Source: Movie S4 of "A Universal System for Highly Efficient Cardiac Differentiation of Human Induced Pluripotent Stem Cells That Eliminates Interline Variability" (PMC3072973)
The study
The authors develop a method for turning human pluripotent stem cells into heart muscle cells. Cells are aggregated into human embryoid bodies (hEB), and the cells produced are tested for heart-cell markers, electrical behaviour and drug responses.

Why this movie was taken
It is part of the optical mapping of hEB made from the human embryonic stem cell line H9. Contracting hEB were dissected, plated on fibronectin-coated glass, loaded with the calcium dye Rhod-2-AM and given blebbistatin to stop movement. Recording was at room temperature with a 128×128 pixel camera at 490 Hz. The square is the false-colour calcium map (colour key not given; probably blue low, red high). The curve below is probably the calcium signal at the small white box, apparently scrolling with the current time near mid-frame. The printed clock runs from 224 to 5049 ms, about 10 ms per frame. Scale bar lengths are not given; the field is about 520 µm wide if taken at 6×. Whether this hEB was paced or spontaneously active is not stated.

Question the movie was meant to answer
How does intracellular calcium vary over time and across the field in an H9 hEB?

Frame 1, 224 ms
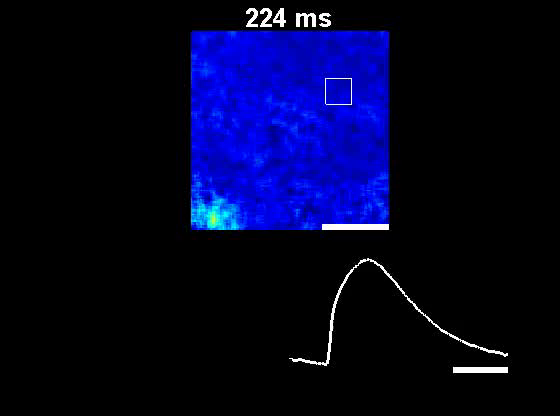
The tissue is a contracting cluster of human cardiomyocytes, probably mixed with non-muscle cells, derived from H9 stem cells. In cardiomyocytes generally, an action potential opens L-type calcium channels, and the entering calcium triggers further release from the sarcoplasmic reticulum through ryanodine receptors. SERCA and the sodium-calcium exchanger then clear it. Stem-cell-derived cardiomyocytes are usually immature, so entry across the membrane may contribute more. Gap junctions pass excitation between cells. Rhod-2 brightens when it binds calcium, while blebbistatin blocks myosin, so the map should follow calcium rather than movement. The recording asks whether these cells cycle calcium together, and in what order.

At this moment most of the cells are in diastole, holding cytosolic calcium low across nearly the whole field. The boxed cells are also at rest: if the trace scrolls through mid-frame, they sit on its slightly falling baseline (perhaps residual calcium removal, or dye bleaching), with a steep rise and slow decay still ahead. Cells in one corner, far from the box, already show a higher signal. They may be starting the next transient, or recovering late from the last one; uneven dye signal could also produce this patch, and one frame cannot separate these.

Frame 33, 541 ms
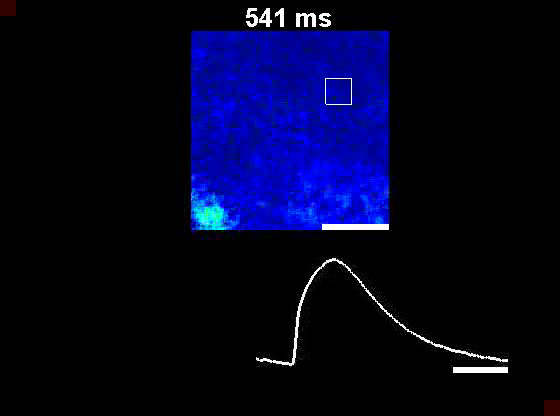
Most of the cells are still in diastole, and their resting signal drifts down slightly as the map darkens away from the bright corner. This matches the boxed cells' falling baseline, and slow calcium extrusion or dye bleaching could each explain it.

The corner cells stay bright for over 300 ms without spreading to their neighbours. That weakens my earlier idea that they were starting the next transient. Uneven dye or noisy scaling in weakly responding tissue is more likely, though persistently high calcium is possible.

By 541 ms, cells along the side of the field farthest from the box show a faint, broader rise that was not there about 50 ms earlier. They may be the first to be excited, with calcium entry and release just beginning, but the change is small and needs later frames to confirm. The boxed cells remain at rest, with the steep upstroke now almost at mid-frame. If excitation is arriving from that side, it should reach them within tens of milliseconds.

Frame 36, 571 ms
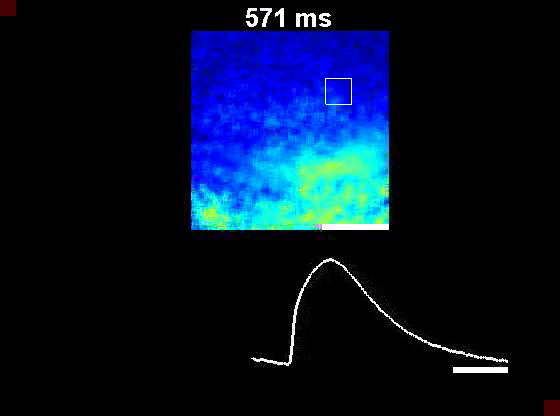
The cardiomyocytes have now fired, and a calcium transient is spreading through the tissue, which confirms that the faint rise at 541 ms was real. Within 30 ms, cells in the quarter of the field below the box go from near rest to intermediate calcium. Rhod-2 then brightens successively closer to the box and sideways toward the bright corner. The leading edge advances at very roughly 5–10 µm per ms, if the field is 520 µm wide. Calcium waves carried by diffusion and release typically travel about 0.1 µm per ms, so action potentials passing through gap junctions are the likelier carrier, each triggering local calcium entry and release.

The first patch brightens almost together, so excitation may have entered from outside the field or from deeper cells; the pacemaker or pacing site is not shown.

The boxed cells remain near diastole, with a slight rise at their near edge. The corner cells also brighten slightly, so they may be responding on top of their raised signal.

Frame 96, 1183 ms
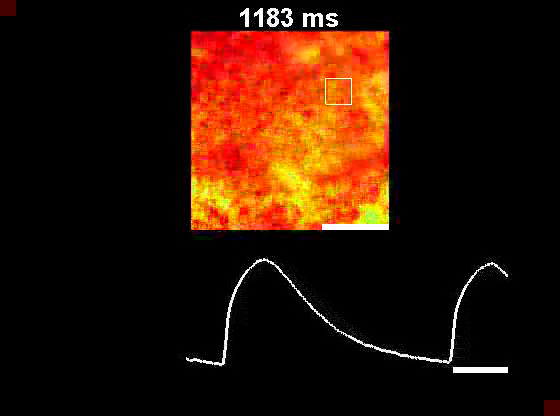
The cardiomyocytes have completed a shared calcium rise and are beginning to clear it. By about 620 ms excitation has reached the whole field, some 50 ms after the first patch; the boxed cells start about 27 ms after that patch and those along the edge beyond the box last, which supports orderly spread through gap junctions. The upper-left cells start only about 10–15 ms after the boxed cells but climb more slowly, so they still lag at 673 ms; slower local entry or release probably explains this better than late arrival.

Rhod-2 then climbs more slowly everywhere, and the map peaks near 900–980 ms. The boxed cells' trace agrees: a steep rise, then a slower climb, peaking roughly 380 ms after onset. The fast phase probably reflects the initial entry and release; continued entry during a long action potential, with slow removal at room temperature, could explain the slow phase.

By 1183 ms calcium is falling, probably through SERCA and sodium-calcium exchange. The fall is patchy, and the slow-rising upper-left cells remain among the highest, by far more than a 10–15 ms later start could produce.

The odd corner, high at rest, is relatively low near the peak. This compressed range favours weak, noisy signal over persistently high calcium.

The trace's next upstroke implies a beat interval of about 2.1 s, spontaneous or paced.

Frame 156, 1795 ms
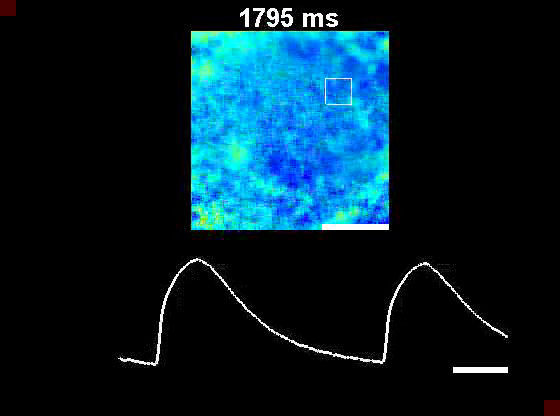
The cardiomyocytes are relaxing into diastole, removing cytosolic calcium across the whole field with no sign of a second excitation. The boxed cells' trace falls from about three quarters of peak amplitude to about one fifth, passing half near 1420 ms, roughly 480 ms after peak. The fall slows as calcium drops, as expected if SERCA and sodium-calcium exchange carry less flux when less calcium is available; room temperature probably prolongs it.

Cells near the box and in a lower central patch recover first, while the upper-left cells reach half-recovery about 160 ms after the boxed cells. They were excited only 10–15 ms after them, so activation order explains little of this, and one small lower-left group recovers later still. Removal rate or action potential duration probably differs locally, though uneven dye could contribute.

The odd lower-left corner again reads relatively high as its neighbours approach rest, supporting a weak, noisy signal there.

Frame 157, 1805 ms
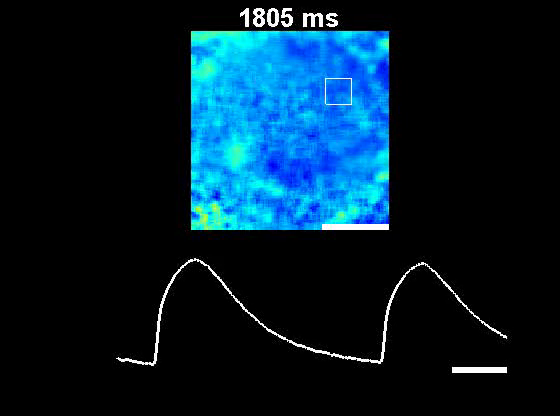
The cardiomyocytes are still relaxing, and 10 ms is too short for them to change measurably. At this stage of the decay, the boxed cells' trace falls by only about half a percent of peak amplitude in that time, so the slightly darker, smoother map cannot be read as a burst of calcium removal; the fine-grained differences are within frame-to-frame noise and compression.

The regional pattern does persist: the upper-left cells and the small lower-left group remain above their neighbours, while the lower central patch stays lowest. Those differences are therefore not single-frame flicker, though slower local removal and uneven dye remain possible causes. No new excitation appears.

The trace's next upstroke starts from a slightly higher baseline and reaches a slightly lower peak than this beat's. The boxed cells may begin it before calcium removal is complete, though signal drift could also contribute.

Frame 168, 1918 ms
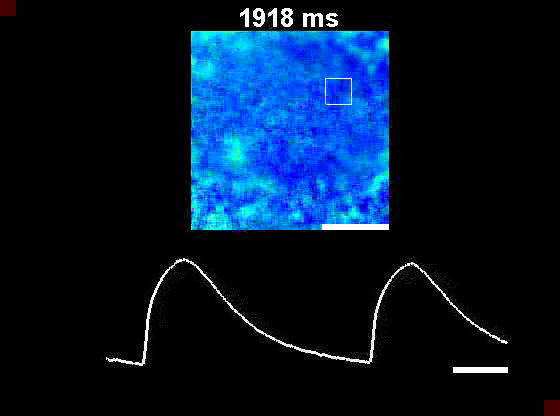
The cardiomyocytes continue clearing calcium and approach diastole. Over 113 ms the Rhod-2 signal falls across nearly the whole field, a change now clearly larger than flicker. The boxed cells' trace drops only from about 22% to about 17% of peak amplitude, so they are in the slow tail of removal, probably with SERCA and sodium-calcium exchange working at low calcium.

The upper-left cells are still slightly high, but they have moved closer to their neighbours. That fits slower recovery better than a fixed difference in dye; their slightly later excitation is too small a delay to matter here. The small lower-left group still stands out, so slower local removal or a lasting dye offset remains possible there. The lower central patch stays among the lowest.

The odd corner loses its highest values, unevenly. Its cells may be relaxing too, but the signal is too noisy to be sure.

No cells re-excite. By the trace, the boxed cells' next upstroke is still roughly 0.75 s away, leaving time for further removal.

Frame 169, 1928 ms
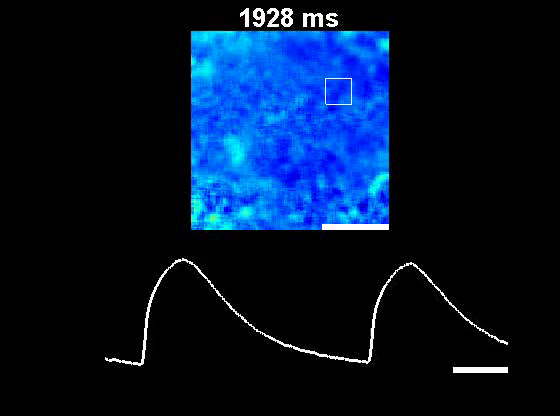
The cardiomyocytes are still in the slow tail of calcium removal, and in 10 ms they do not change measurably. The boxed cells' trace falls by well under one percent of peak amplitude, so the smoother map reflects noise and compression, not faster clearance. No cells re-excite.

The lasting regional differences hold: the upper-left cells and the small lower-left group remain slightly high, and the lower central patch stays low. A narrow strip of cells at the field's edge below the box is also high in both frames. It lies on the side that fired early, so late excitation is an unlikely explanation; slower local removal or uneven dye is more likely.

The odd corner still mixes high and very low spots, but its average is unchanged from 1918 ms, so the fall since 1805 ms has not been reversed. Its cells may therefore be relaxing with the rest; the spot-to-spot scatter still points to a weak, noisy signal.

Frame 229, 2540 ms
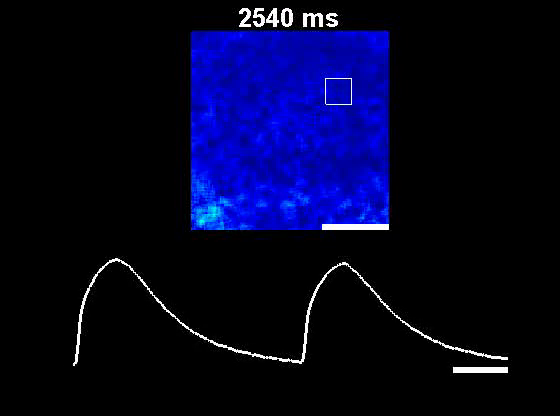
The cardiomyocytes have almost completed diastolic calcium removal and returned together to rest, with no new excitation. Over 612 ms the Rhod-2 signal falls across the field, while the boxed cells' trace creeps from about 17% to only a few percent of peak amplitude. This slow approach fits SERCA and sodium-calcium exchange nearing balance with resting calcium leak.

The upper-left cells, the small lower-left group and the edge strip below the box all fade toward their surroundings, the first largely by 2336 ms and the other two later, leaving only faint traces. That argues against the fixed dye offset I had considered; slower local removal or longer action potentials fit better, although uneven dye that scales the whole transient remains possible.

The odd corner stays high, as in the previous diastole, and weaker speckle along the lower edge predates this frame, so neither marks a new wave. By the trace, the boxed cells' next upstroke is about 110 ms away.

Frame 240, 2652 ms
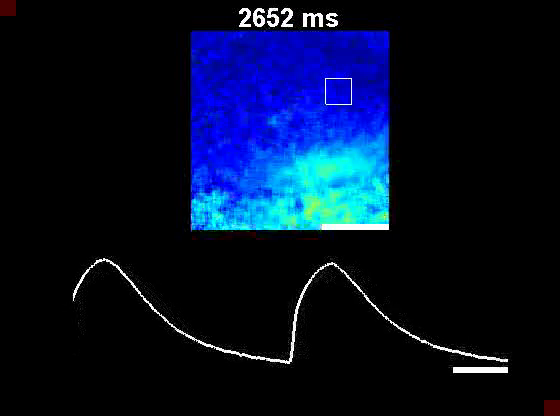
The cardiomyocytes have started a second shared calcium transient, and it begins in the same region as the first. Cells below the box stay at rest through 2611 ms, show a faint, broad rise by 2632 ms, and reach intermediate calcium by 2652 ms. A pause of roughly 2.09 s separates this onset from the last, matching the interval in the trace. A repeated entry site and interval suggest a stable driver, either a pacemaker region or a pacing electrode. No gradual calcium climb is visible beforehand, so these cells may be driven from elsewhere, although a small pacemaker ramp could be lost in noise.

The map brightens toward the box and along the lower edge, as before, consistent with action potentials crossing gap junctions and triggering calcium entry and release. The boxed cells remain near rest, just as their trace's upstroke reaches mid-frame, which supports reading mid-frame as the present. The upper cells have not yet fired. The lower-edge speckle stayed weak until this rise, so it was not an early wave.

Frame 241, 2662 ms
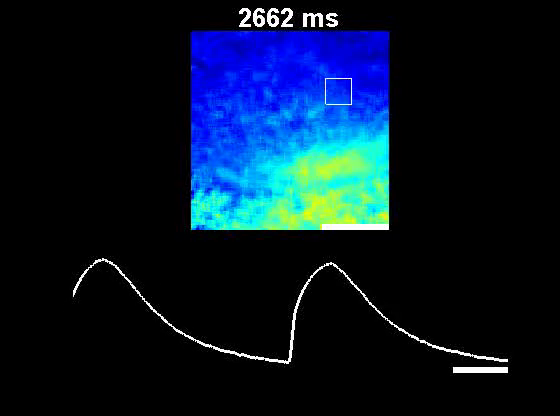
The second transient is in its fast phase: cells below the box are still gaining calcium steeply while excitation recruits the tissue ahead of them. In only 10 ms, Rhod-2 in the early region rises clearly, far beyond the flicker seen between neighbouring diastolic frames. L-type entry and sarcoplasmic reticulum release probably both contribute, well in excess of removal.

The intermediate-calcium boundary moves toward the box by very roughly 40–55 µm, or 4–5.5 µm per ms if the field is 520 µm wide. That is at the low end of my earlier estimate, but still far too fast for a diffusing calcium wave. Because cells also brighten in place, this is not a clean conduction velocity.

The boxed cells are just beginning to respond, most clearly on their near side, as their trace reaches the foot of its upstroke. Cells beyond them remain at rest. A faint, patchy rise also reaches the left-middle tissue at about the same time, either early excitation or light blurred from deeper cells. The pattern closely resembles 571 ms, supporting a repeated activation path.

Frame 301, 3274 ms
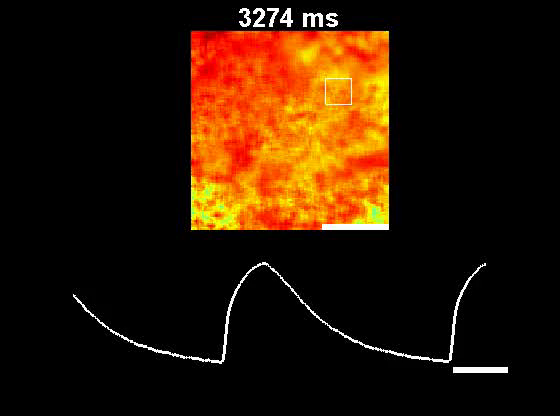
The cardiomyocytes have completed their second shared calcium rise and are now clearing it. Every region is rising by about 2700 ms; the upper-left cells start close to their neighbours but climb more slowly, and by 2866 ms they have nearly caught up. As in the first beat, slow local entry or release explains that lag better than late arrival. Rhod-2 peaks around 2970–3070 ms. The boxed cells' trace peaks about 380 ms after onset, as in the first beat, and has now fallen to roughly three quarters of its amplitude.

Recovery repeats its pattern too: the upper-left cells, the small lower-left group and the edge strip below the box stay high, while cells beyond the box and in a central band fall first. Such repetition points to stable local properties, probably action potential duration or SERCA and exchanger activity, though uneven dye could scale the signal.

Both lower corners read relatively low through the peak, fitting weak, noisy signal. The trace's next upstroke is about 1.46 s away, again a 2.1 s interval, so rhythm and activation order both look steady, whether spontaneous or paced.

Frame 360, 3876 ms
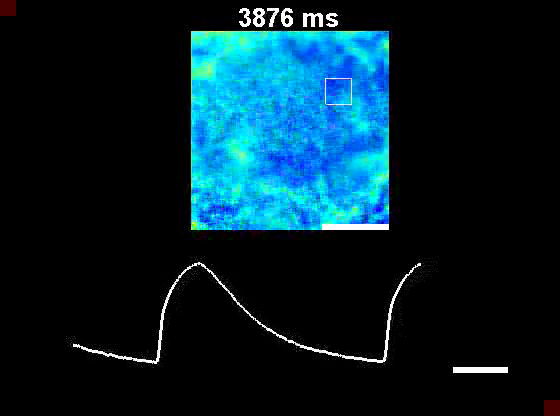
The cardiomyocytes are relaxing from their second beat, lowering cytosolic calcium across the whole field with no new excitation. The boxed cells' trace drops from roughly three quarters to about one fifth of its peak amplitude. It passes half near 3480 ms, about 450 ms after peak, then flattens, much as in the first beat. SERCA and sodium-calcium exchange are therefore probably clearing a similar load at a similar rate each time.

Recovery is again staggered. Cells near the box fall first, followed by a central-to-lower patch, while cells along the upper-left edge and the small lower-left group trail the boxed cells by about 200 ms or more. Cells toward the lower edge below the box also lag although their side fired early, so firing order alone cannot explain this; action potential duration or removal rate probably differs locally.

The odd corner no longer stands above its surroundings, whereas it did at this stage of the first beat. That inconsistency further favours a weak, drifting signal over persistently high calcium. The boxed cells' next upstroke is roughly 0.85 s away.

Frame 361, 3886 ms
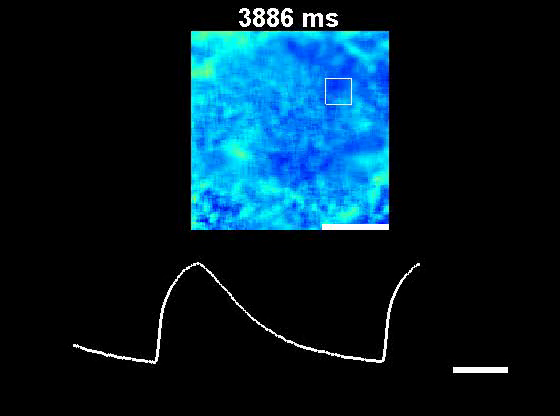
The cardiomyocytes are still clearing calcium from their second beat, and 10 ms is too short for them to change measurably. The boxed cells' trace falls by no more than about half a percent of peak amplitude, so the slightly darker, smoother map reflects noise and compression, as in the matching pair near 1800 ms. No cells re-excite.

The regional differences persist: the upper-left cells, the small lower-left group and the edge strip below the box stay relatively high, while cells around the box and in the central-to-lower patch stay low. That supports staggered recovery, though uneven dye could scale it. The odd corner remains speckled and, on average, level with the rest.

The trace shows the boxed cells' third upstroke about 0.85 s away, starting from nearly the same baseline and reaching a similar level by the time the trace ends. Calcium removal therefore appears nearly to balance entry and release from beat to beat.

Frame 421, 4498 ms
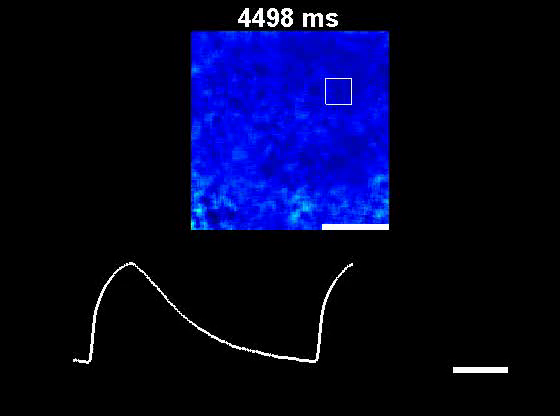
The cardiomyocytes have nearly finished relaxing from their second beat and are back in shared diastole, with no new excitation. Over 612 ms the boxed cells' trace falls from about one fifth to roughly 4–6% of peak amplitude. About two thirds of the fall, in the map and in the trace, comes before about 4200 ms, and the rest more slowly. SERCA and sodium-calcium exchange are probably again approaching balance with resting leak, as before the second beat.

The upper-left cells fade gradually and have nearly rejoined their neighbours by now, while the small lower-left group and the edge strip below the box remain faintly visible. Repeated catching-up fits local differences in removal or action potential duration, though a small dye offset could explain the last traces.

Speckle along the lower edge and in the odd corner shifts without spreading, so it is probably noise rather than an early wave. By the trace, the boxed cells' third upstroke is about 0.25 s away, keeping the 2.1 s rhythm.

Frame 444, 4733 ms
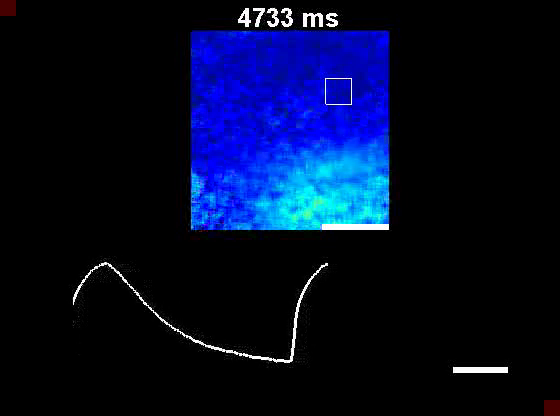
The cardiomyocytes have begun a third shared calcium transient, again in the tissue below the box. They stay at rest through 4692 ms, completing a long diastole. By 4733 ms Rhod-2 has risen across a broad patch, highest near the field's edge, with a fainter front extending toward the box. L-type entry and sarcoplasmic reticulum release are probably starting here, while the boxed and upper cells wait for the action potential to arrive through gap junctions. The boxed cells remain at diastolic level, with the foot of their trace's upstroke close to mid-frame.

This onset follows the second by about 2.1 s, so two successive intervals agree and three beats have entered on the same side. A steady driver is now better supported, but a pacemaker and an electrode would look alike. The patch reaches the edge, so the true origin may lie outside the field. No slow calcium climb precedes it. The odd corner is still only speckled, with no clear response yet.

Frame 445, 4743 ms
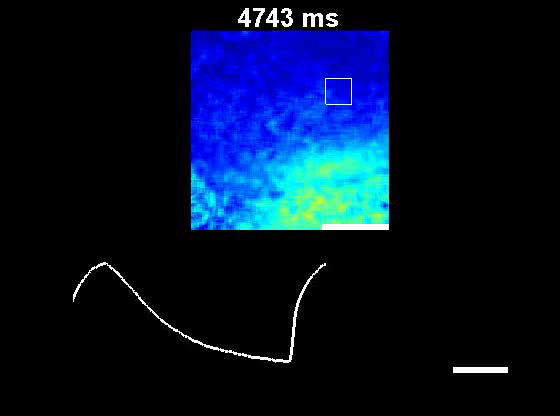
The third transient is in its fast phase: cells below the box are gaining calcium steeply while excitation recruits the tissue ahead. In 10 ms, Rhod-2 there climbs from low-intermediate to clearly intermediate, well beyond diastolic flicker. L-type entry, probably with sarcoplasmic reticulum release, is far outrunning SERCA and the exchanger.

The intermediate-calcium boundary shifts toward the box by very roughly 30–50 µm, or 3–5 µm per ms. This again suits action potentials passing through gap junctions, although cells brightening in place can mimic some of that advance. A fainter rise runs ahead into the central and left-middle tissue and just touches the boxed cells, whose trace is at the foot of its upstroke. Cells beyond them still rest. Early excitation or light from deeper cells could produce this faint zone.

The pattern closely matches 2662 ms, about 2.08 s earlier, so activation path and rhythm are both repeating. The odd corner also responds: though patchy, its average climbs well beyond its resting fluctuation within these 10 ms, in step with the neighbouring tissue. Either its own cells fire or scattered light reaches it.

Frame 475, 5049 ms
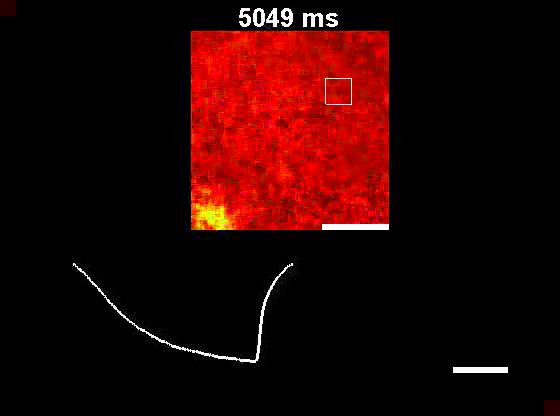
The cardiomyocytes have carried their third beat through the whole field and are close to peak calcium, with no relaxation yet. The upper cells go from rest to intermediate levels within about 50 ms of the last frame, then all cells climb more slowly for roughly 200 ms. That again suggests a fast entry-and-release phase, then probably continued entry during a long action potential that outpaces removal. The upper-left cells lag clearly until about 4900 ms and have nearly caught up by 5000 ms. They start within about 10–15 ms of the boxed cells and before those along the edge beyond the box, so slower local entry or release is again the likelier reason.

The boxed cells' trace ends at mid-frame, still rising about 320 ms after onset, which supports mid-frame as the present. It has already reached roughly the second beat's peak, so entry and release look similar from beat to beat.

The odd corner rises too but stays below its neighbours, so it may respond weakly or pick up scattered light. Overall, these cells share a steady 2.1 s calcium cycle, activated from one side; what drives it remains unknown.

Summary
Human cardiomyocytes derived from H9 stem cells act here as one coupled tissue. Action potentials, probably passing through gap junctions, trigger calcium entry and sarcoplasmic reticulum release in each cell; SERCA and sodium-calcium exchange then probably clear it. These mechanisms come from other work: in human embryonic stem cell cardiomyocytes, L-type block abolishes the transient and SERCA block cuts it to about a fifth (PMC2671137). Rhod-2 shows only the calcium signal.

The tissue rested at 224 ms, then fired three times, with map onsets near 541, 2632 and 4723 ms, 2.09 s apart. Each time the cells below the box rose first, the boxed cells followed about 27 ms later, and the whole field was active within roughly 50 ms, the edge beyond the box last. The apparent speed, roughly 7–10 µm per ms if the field is 520 µm wide, far exceeds the 0.1 µm per ms of a diffusing calcium wave (PMC8706945). The boxed cells rose steeply, then slowly, peaking about 380 ms after onset. They fell to half about 450–490 ms later and to a few percent by 2540 and 4498 ms. The third beat was still near its peak when the movie ended at 5049 ms.

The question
Calcium cycles regularly over time and nearly in unison across the field, with a short, repeatable activation delay and a patchier recovery. The movie answers clearly for timing and sequence: rest at 224 ms, one-sided onset at 571, 2652 and 4733 ms, field-wide high signal near 900–980 and 2970–3070 ms and at 5049 ms, and uneven decay at 1795 and 3886 ms.

It answers only partly for amount. The signal is not calibrated, and nearly every point reaches the top of the scale, so each pixel is probably scaled to its own range, hiding differences in amplitude. The odd corner fires in step with the rest, but its weak, noisy, drifting signal makes its resting level unreliable. Spontaneous and paced activity cannot be separated.

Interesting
1. Rise and recovery differ locally and repeatably. Upper-left cells start only 10–15 ms after the boxed cells, yet rise more slowly and reach half-recovery 160–200 ms later. A small group below them and an edge strip below the box also trail, though the strip lies on the early side. Firing order therefore explains little; release, action potential duration or calcium removal may differ. The pattern is fairly certain, the cause is not. Test: map voltage and calcium together, slow SERCA, then stain for SERCA and cardiomyocyte subtypes.

2. Calcium keeps climbing slowly for about 300 ms after the fast upstroke. In a separate voltage recording of H9 hEB from this study, the action potential stays above half height for about 360–385 ms, close to the time calcium peaks here, which fits prolonged entry. Slow, immature release, room temperature, blurred deep signal or some Rhod-2 in mitochondria, whose transients are slower (PMC8818789), could contribute. Moderately sure. Test: repeat at 37 °C with a faster dye, ryanodine or a partial L-type block.

3. Every beat enters from one side without a visible calcium ramp, and the two intervals agree within one frame. A pacemaker or electrode outside the field could drive it; the voltage recording has nearly the same interval, 2.07 s, which a shared pacing rate or the same preparation could explain. Sure of the repetition, unsure of the source. Test: widen the field, check stimulation records, and block HCN channels or release.

